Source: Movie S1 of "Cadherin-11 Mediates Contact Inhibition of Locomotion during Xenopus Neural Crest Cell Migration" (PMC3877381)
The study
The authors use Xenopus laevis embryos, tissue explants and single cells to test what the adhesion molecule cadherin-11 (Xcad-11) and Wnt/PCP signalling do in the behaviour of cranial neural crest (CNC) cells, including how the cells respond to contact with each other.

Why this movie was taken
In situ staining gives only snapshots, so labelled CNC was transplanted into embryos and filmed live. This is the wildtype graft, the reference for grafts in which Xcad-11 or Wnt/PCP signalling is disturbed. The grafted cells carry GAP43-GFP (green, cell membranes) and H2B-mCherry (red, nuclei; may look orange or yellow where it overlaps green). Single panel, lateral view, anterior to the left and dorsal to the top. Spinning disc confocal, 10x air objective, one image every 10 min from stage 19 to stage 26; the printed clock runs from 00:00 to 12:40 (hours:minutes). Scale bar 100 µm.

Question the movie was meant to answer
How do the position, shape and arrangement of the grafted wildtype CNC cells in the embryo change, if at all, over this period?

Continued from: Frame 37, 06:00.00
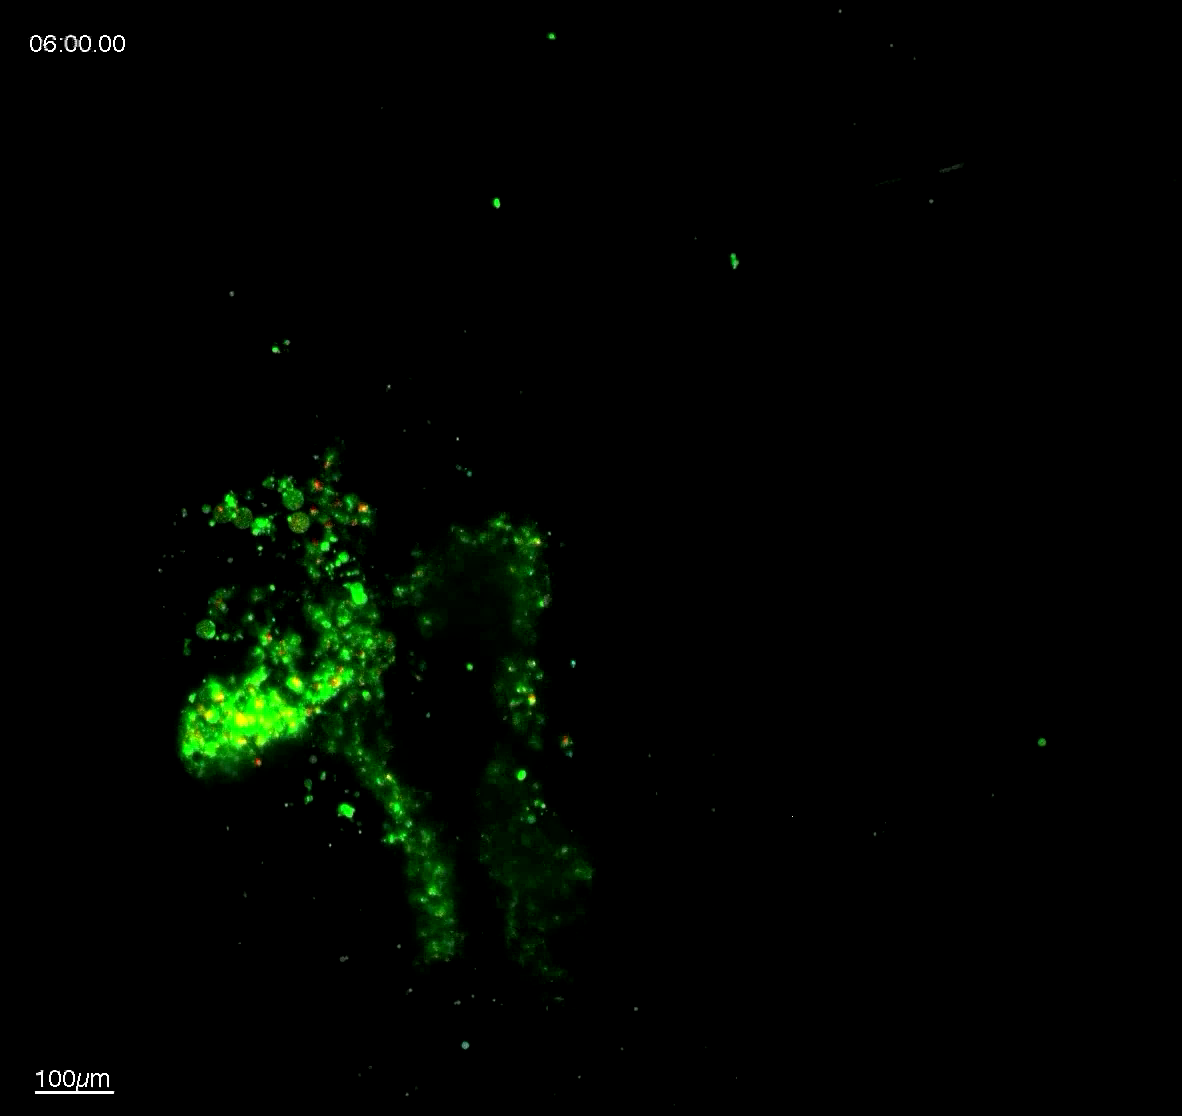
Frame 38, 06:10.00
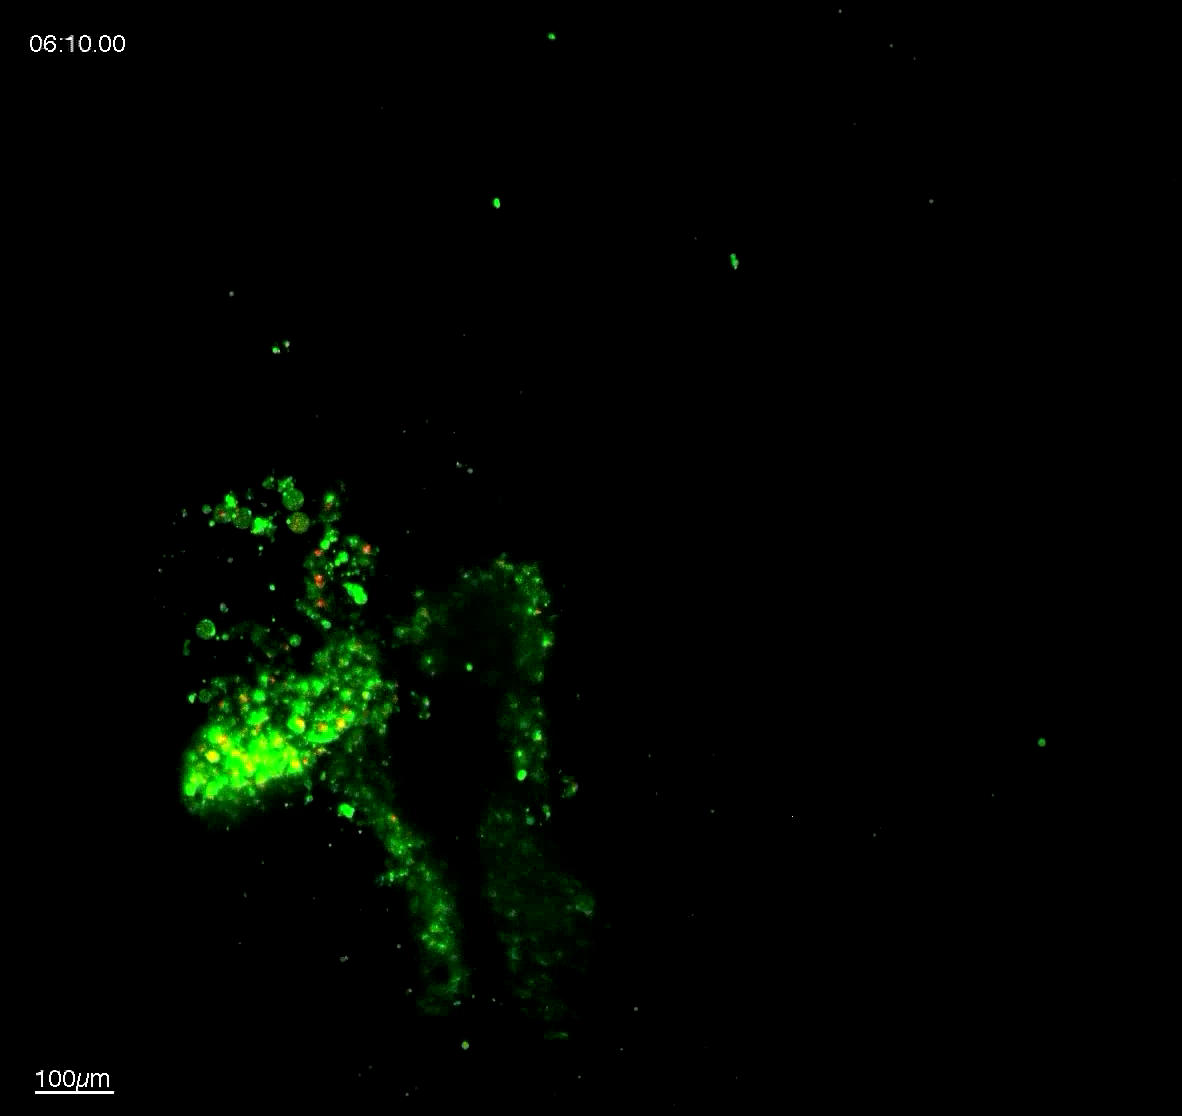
The embryo slipped ventrally again, carrying the whole graft with it, so this interval reports little new crest migration. The lobe, front stream, posterior column and dorsal arc all drop by roughly 50 µm in 10 minutes. That is several times faster than the front stream's earlier advance of about 1.6 µm/min, and the spacing between streams is almost unchanged. The front stream's tip descends slightly farther, by perhaps 10-20 µm, which could be real advance or deeper cells coming into focus.

The loose dorsal material separates into two populations: small cells with compact H2B-mCherry nuclei move down with the graft, whereas the large rounded cells and several bright clumps stay put. The moving cells are therefore probably attached to the embryo, while the stationary ones are likely shed cells or debris outside it.

The lobe's dorsal flank looks fuller and its cells crisper, but a change in depth during the slip could explain this as well as closer packing. The posterior column's fork and the near gap above it persist.

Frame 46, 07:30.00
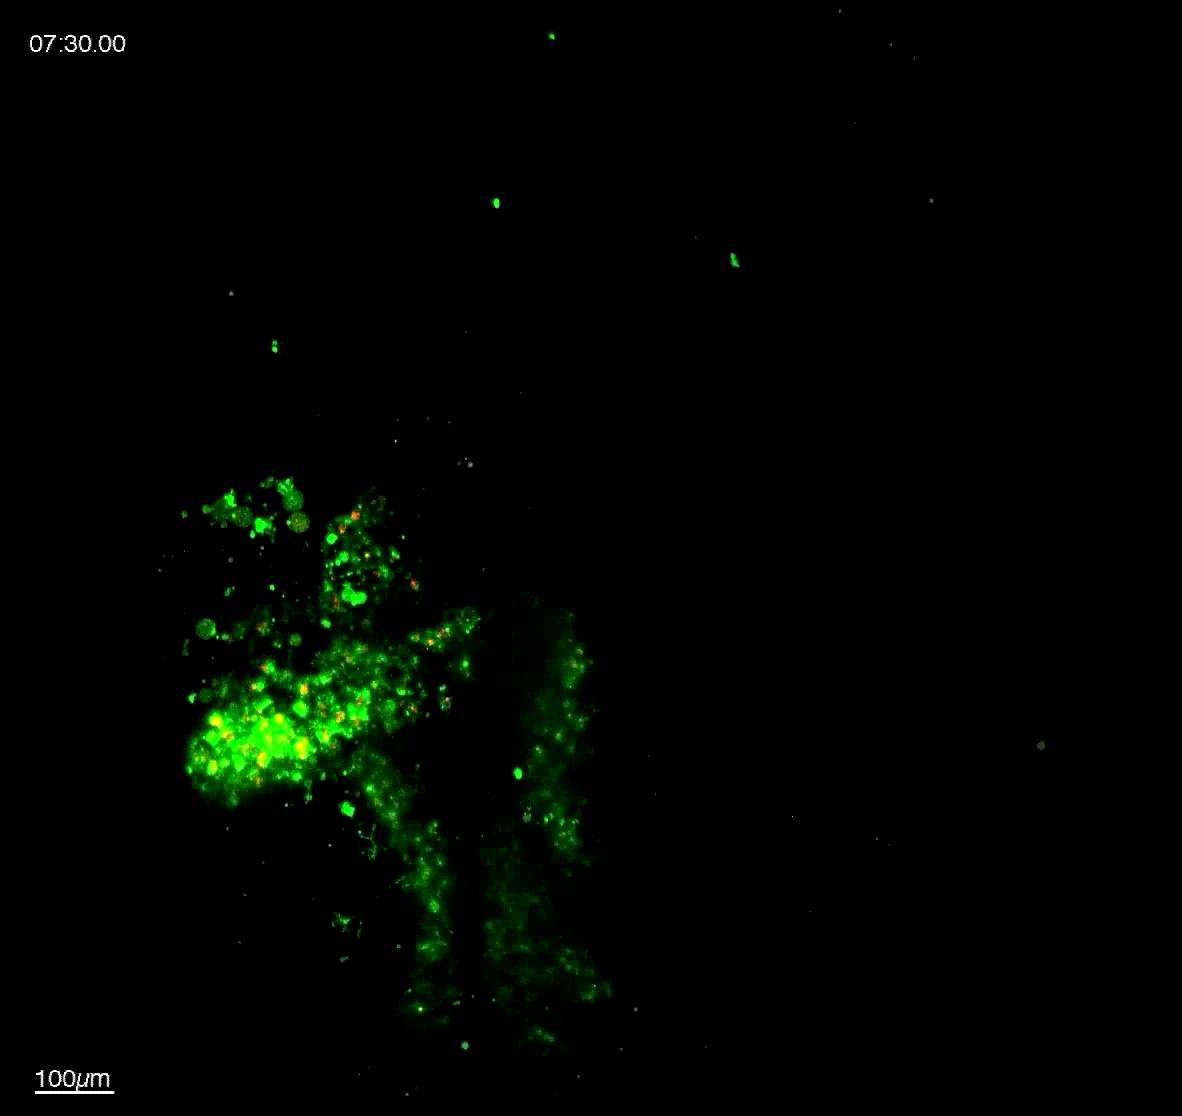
The posterior crest column is breaking into two: its ventral part keeps descending and forking, while its dorsal limb separates behind it. The embryo also rotates slowly, by about 4-5°, which lifts the lobe's front and swings the front stream's tip a little anteriorly while the rounded, stationary cells hold still. The limb's cells move about 40 µm posteriorly, and 20-30 µm of that exceeds the rotation, so they are diverging from the lobe.

The posterior branch of the fork descends about 100 µm. Above it, the limb widens and extends ventrally, ending behind the ventral part; it may be forming a separate posterior stream. Meanwhile the arc's roof fades and breaks, either because cells drain away or because they leave focus, and its anterior end joins the cells behind the lobe instead of descending.

The front stream gains little ventral ground, but from about 06:20 a cell or small group leaves its anterior side, drawing out a thin process that is visible until 07:20. By 07:30 the cell lies about 80 µm away in the cell-poor space beneath the lobe, and only a stub of the process shows, so it has moved out alone but may still be tethered. A second tuft of fine processes sprouts from the same flank, while the streams remain largely collective.

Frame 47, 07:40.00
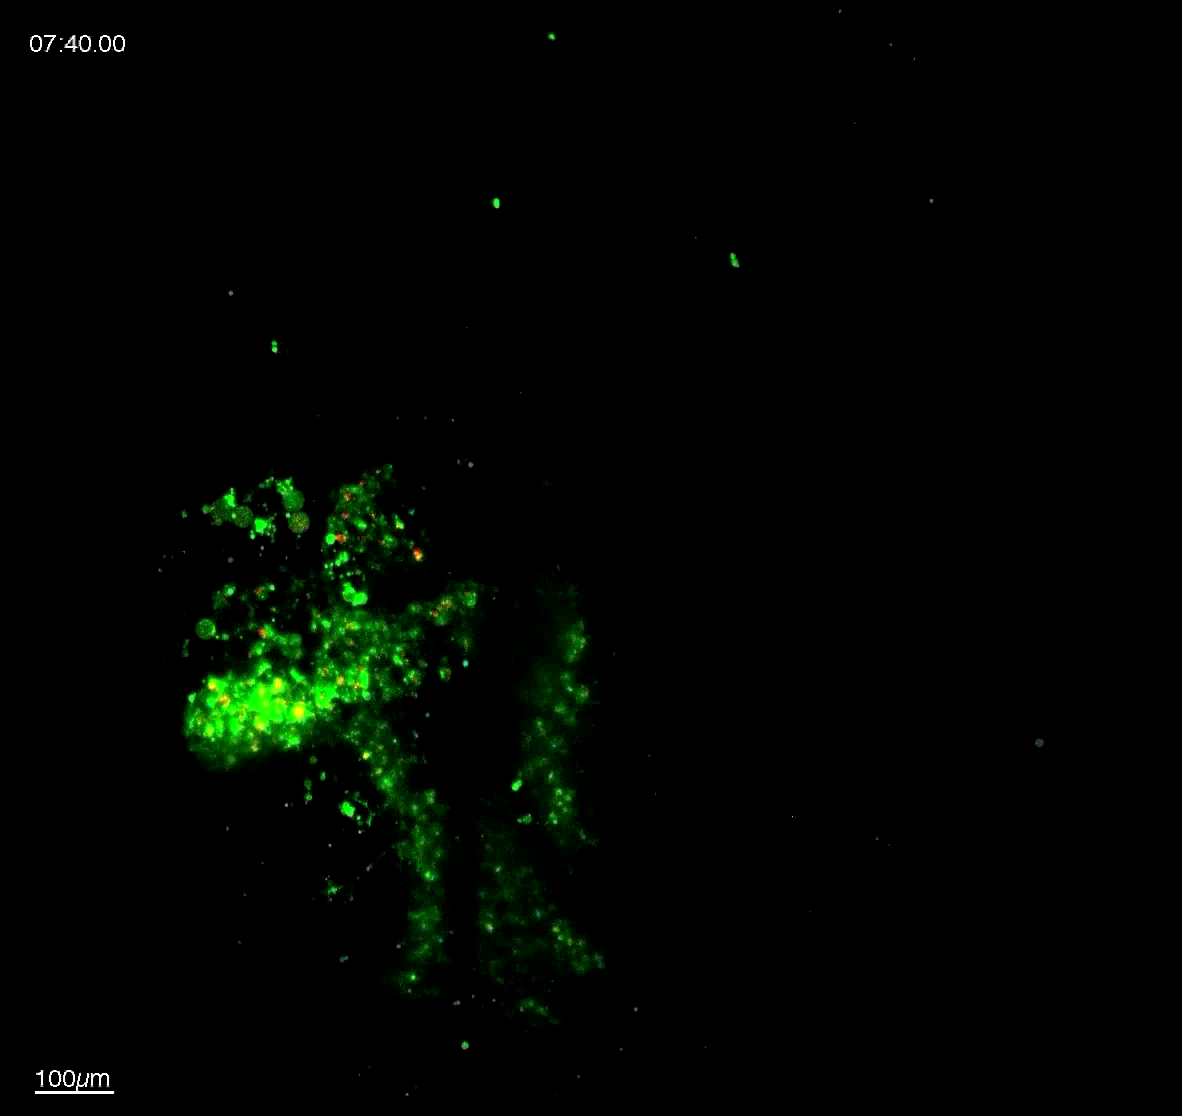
The embryo has slipped back dorsally, carrying the crest with it, so this interval shows little new migration. The lobe and front stream rise by about 40-48 µm in 10 minutes and the two posterior columns by about 32-38 µm, a difference a slight rotation would give, and the corridors between streams keep their width. The large rounded cells, and a bright clump beneath the lobe, stay put while the crest moves past. This reverses much of the earlier ventral slip, so the streams' apparent retreat is not crest cells withdrawing.

The cell or small group that left the front stream rises with the graft, so it is within the embryo rather than shed debris. A fine, broken GAP43-GFP line again runs from the stream's anterior side toward it. This is probably a retraction fibre or long protrusion, so the cell is probably still tethered while exploring the cell-poor space.

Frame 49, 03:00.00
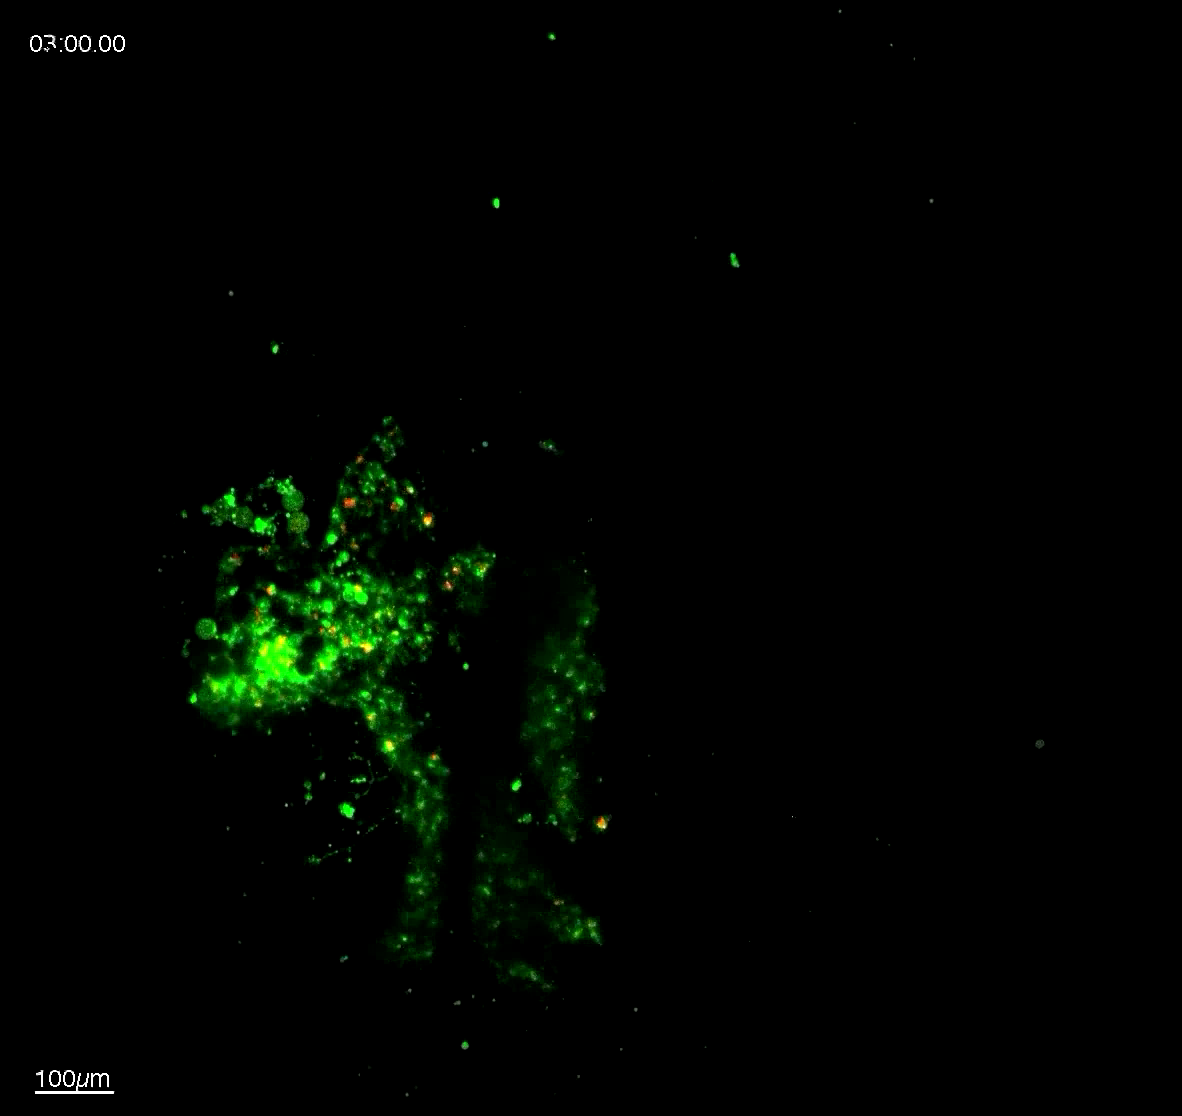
The embryo has slipped dorsally again, carrying the crest with it, so the streams' apparent rise is not retreat. The printed hour looks corrupted: stream layout and frame order fit 08:00, not a return to 03:00. Mostly in the last 10 minutes, the lobe, front stream, second column's fork and dorsal nucleated cells rise about 35-50 µm, while the large rounded cells stay put. The posterior limb, now a third column, has a tip that rises only about 10-15 µm, so it may have gained ventral ground against the graft, though tilt could contribute.

A hole about 30 µm wide opens in the lobe, whose cells look looser. Cells may be separating briefly, as around 01:50, but its sudden appearance with the slip makes a changed focal plane equally likely.

The cell that left the front stream rises with the graft, shifts roughly 25 µm anteriorly and becomes drawn out, with its tether now beaded, consistent with continued exploration. The fine GAP43-GFP processes beside the front stream also rise, whereas the adjacent clump does not, so they probably belong to cells inside the embryo. A cell bright for H2B-mCherry emerges beside the third column, probably coming into focus.

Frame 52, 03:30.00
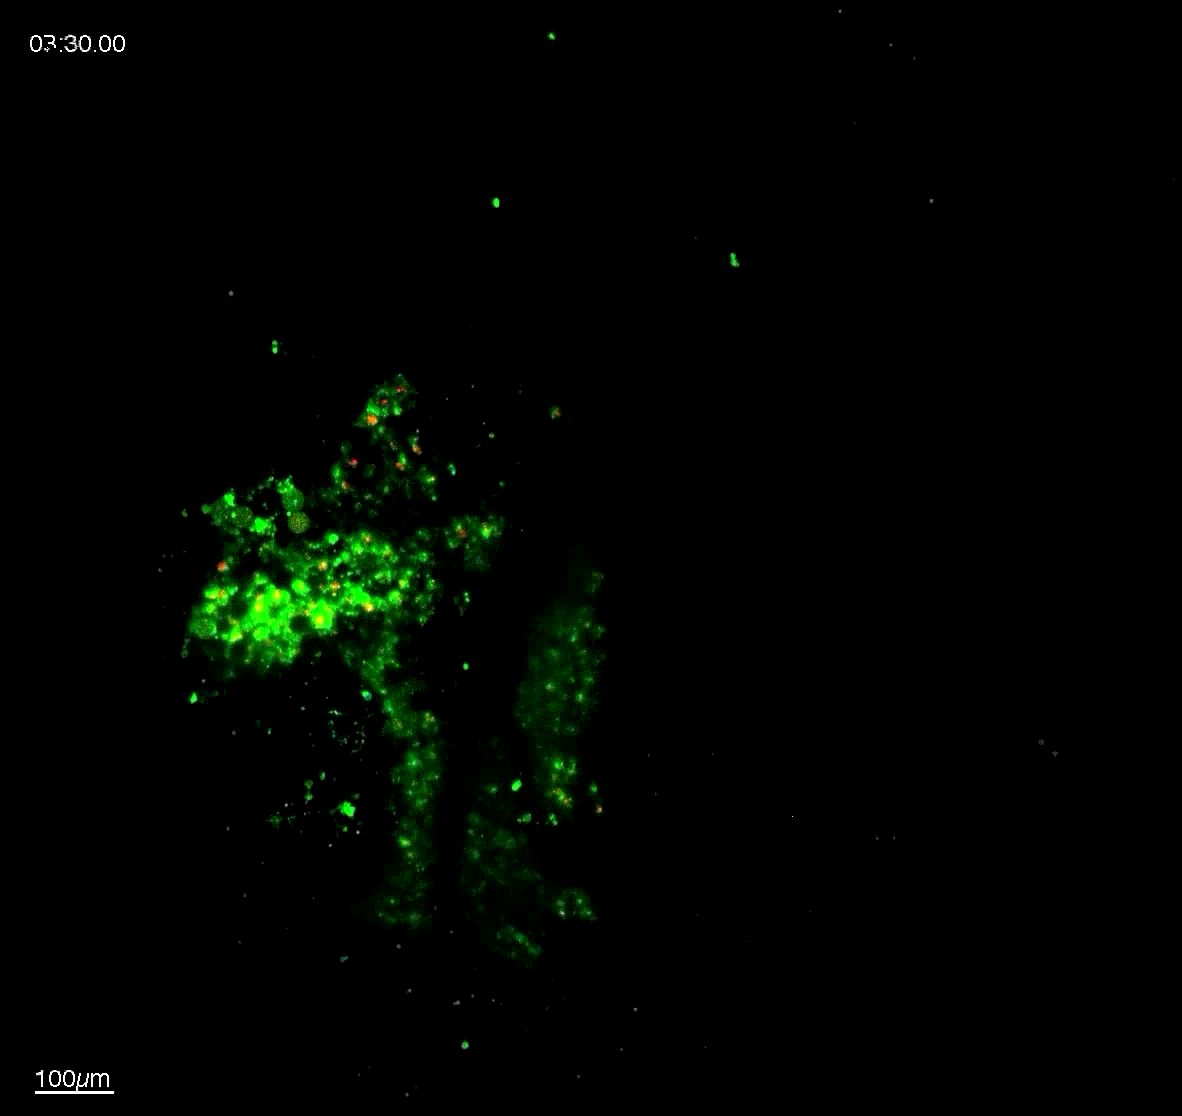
The crest was mostly carried dorsally by another embryo slip, so its streams again appear to retreat without crawling back. By frame order this is about 08:30. Almost nothing moves for 20 minutes; then, in 10 minutes, the lobe, nucleated dorsal cells and front stream rise about 50-60 µm while the large rounded cells stay put. A bright spot at the lobe's anterior corner is also left behind, so it was not a leading crest cell.

The second and third columns rise only about 30-45 µm. The smaller rise of the most posterior parts comes during the slip, so a small rotation is likelier than a burst of migration. The corridors between streams persist.

The lobe's hole lasts through the quiet period and shrinks with the slip. Both its changes coincide with embryo movement, favouring altered focus over cells separating and regrouping.

The faint cell beneath the lobe rises with the graft and shifts roughly 40 µm anteriorly, starting before the slip, which supports exploration. Its tether is no longer clear, so whether it is still attached is unknown.

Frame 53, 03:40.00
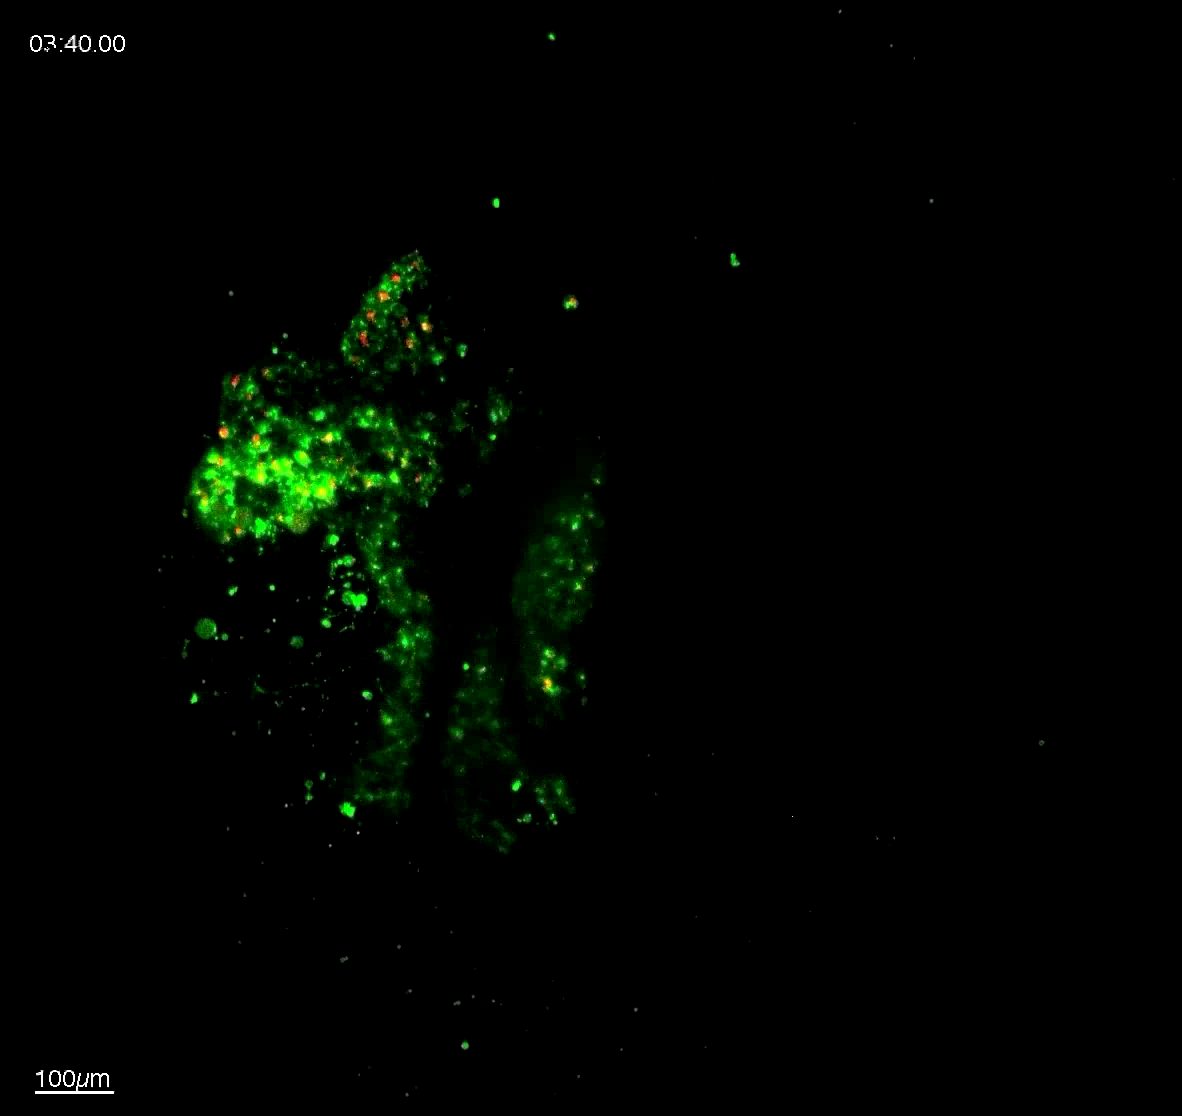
The crest has been swept dorsally by the largest embryo slip so far, so its streams still are not retreating. By frame order this is about 08:40. Lobe, streams and nucleated dorsal cells rise about 140-165 µm in 10 minutes, roughly ten times the front stream's earlier migration rate.

The lobe rises slightly more than the posterior streams, while dorsal cells shift posteriorly and the front stream and second column anteriorly. A rigid rotation of about 3° explains this pattern, so none of it requires active migration. The streams and their cell-poor corridors survive intact.

A large rounded cell that seemed part of the lobe's front stays put and now lies alone beneath it, so some apparent lobe cells were overlying shed cells. Others now overlap the lobe's ventral edge, below a new hole about 40-50 µm wide. Since the hole again appears with a slip, changed focus or overlap is likelier than cells separating. The fine processes beneath the lobe rise with the graft, supporting their place inside the embryo.

